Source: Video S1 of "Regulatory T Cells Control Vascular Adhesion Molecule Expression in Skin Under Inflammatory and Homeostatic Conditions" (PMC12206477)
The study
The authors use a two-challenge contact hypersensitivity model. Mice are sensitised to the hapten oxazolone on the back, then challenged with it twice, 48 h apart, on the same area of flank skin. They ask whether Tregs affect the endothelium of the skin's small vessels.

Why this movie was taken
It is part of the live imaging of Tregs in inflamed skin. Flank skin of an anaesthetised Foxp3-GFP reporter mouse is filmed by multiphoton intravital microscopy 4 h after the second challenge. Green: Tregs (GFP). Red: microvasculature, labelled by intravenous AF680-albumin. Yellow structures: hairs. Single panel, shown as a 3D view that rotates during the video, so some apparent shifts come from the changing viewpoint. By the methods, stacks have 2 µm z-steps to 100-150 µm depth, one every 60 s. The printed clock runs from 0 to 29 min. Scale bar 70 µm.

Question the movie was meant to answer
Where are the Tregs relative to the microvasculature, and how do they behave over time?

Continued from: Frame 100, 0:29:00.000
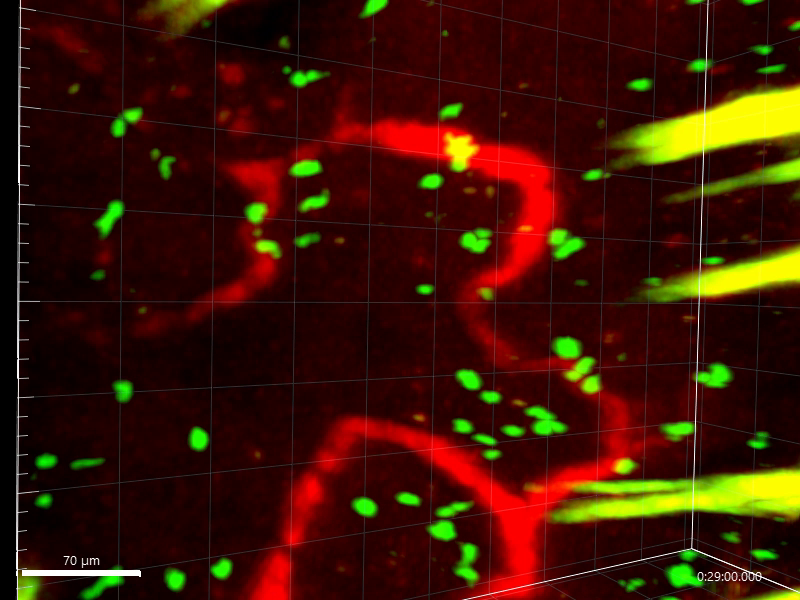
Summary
Regulatory T cells (Tregs) survey inflamed dermis by combining local arrest with stop-and-go crawling, while albumin outlines nearby microvessels. From 0:00, dozens occupy the tissue, mostly outside the vessel outlines. Some crawl at an average of up to about 7 µm/min, with single one-minute steps near 10 µm; others reshape in place. This mixture fits earlier work on challenged flank skin, where over half of Tregs exceeded 2 µm/min at 24 h (PMC8143438). One Treg reaches the lower left vessel, creeps about 18 µm along it at nearly 4 µm/min by 17:13, then leaves its outline in a single step (19:18–20:00). The Treg mass over the wide vessel is present throughout.

Each stack is shown several times as the view turns (mainly 17–23 min), which separates depth from movement. The Tregs around the left vessel slide about 20 µm past its lumen without crawling, and the chain beside the thin branch slides similarly, so neither is held on the vessel.

The haze of albumin between vessels rises more than threefold from 0:00 to 29:00 without a focal source, while the lumens stay much steadier. Slow, diffuse leak is the likeliest reading.

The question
The movie answers this partly. Tregs are distributed through the tissue around the microvasculature, and only a minority contact it. The best candidates are the mass on the wide vessel, the pair at its bend (which moves with the vessel as the view turns), the Tregs that cross or creep along the lower vessel (6:09–20:00), and the one that reaches the thin branch and slides along it (27:10–29:00). The authors' 3D version (Video S2) colours most other Tregs, including those around the left vessel and most along the thin branch, as more than 10 µm from a vessel, although dim vessels may not have been counted. Contacts range from a few minutes to the whole recording.

Slow movement unlike flow fits mainly extravascular cells, but the side of the endothelium is not resolved. There is no comparison without Tregs, so preferential association and effects on endothelium cannot be judged.

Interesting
1. The albumin haze climbs with each new stack and is flat within each held stack even as the view turns, so rotation does not cause it. Confidence in the rise is high, in leak moderate: depth drift or laser injury could contribute. The same measurement in unchallenged and in Treg-depleted skin, with a depth-matched region and a larger tracer, would test it.

2. Tregs also arrest away from vessels. Tregs on either side of the wide-vessel mass keep their places from 0:00 to 29:00. Antigen-presenting cells or local matrix might retain them. I am fairly confident of the low displacement, but not of the cause. Labelled dendritic cells plus MHC class II blockade would test this.

3. The segment joining the left and wide vessels is dark at 0:00, albumin-filled within about a minute, then varies. Perfusion could be intermittent, but a depth shift is equally plausible. Confidence is low. Tracking red cells against a fixed depth landmark, such as collagen second harmonic, would separate them.

4. Rounded signals in the albumin channel persist outside vessels near the upper left. Dermal perivascular macrophages capture blood-borne macromolecules (PMC4961461) and might explain them; autofluorescence or vessel cross-sections are alternatives. Confidence in persistence is moderate, in identity low. Imaging before tracer injection and labelling CD206 would test this.

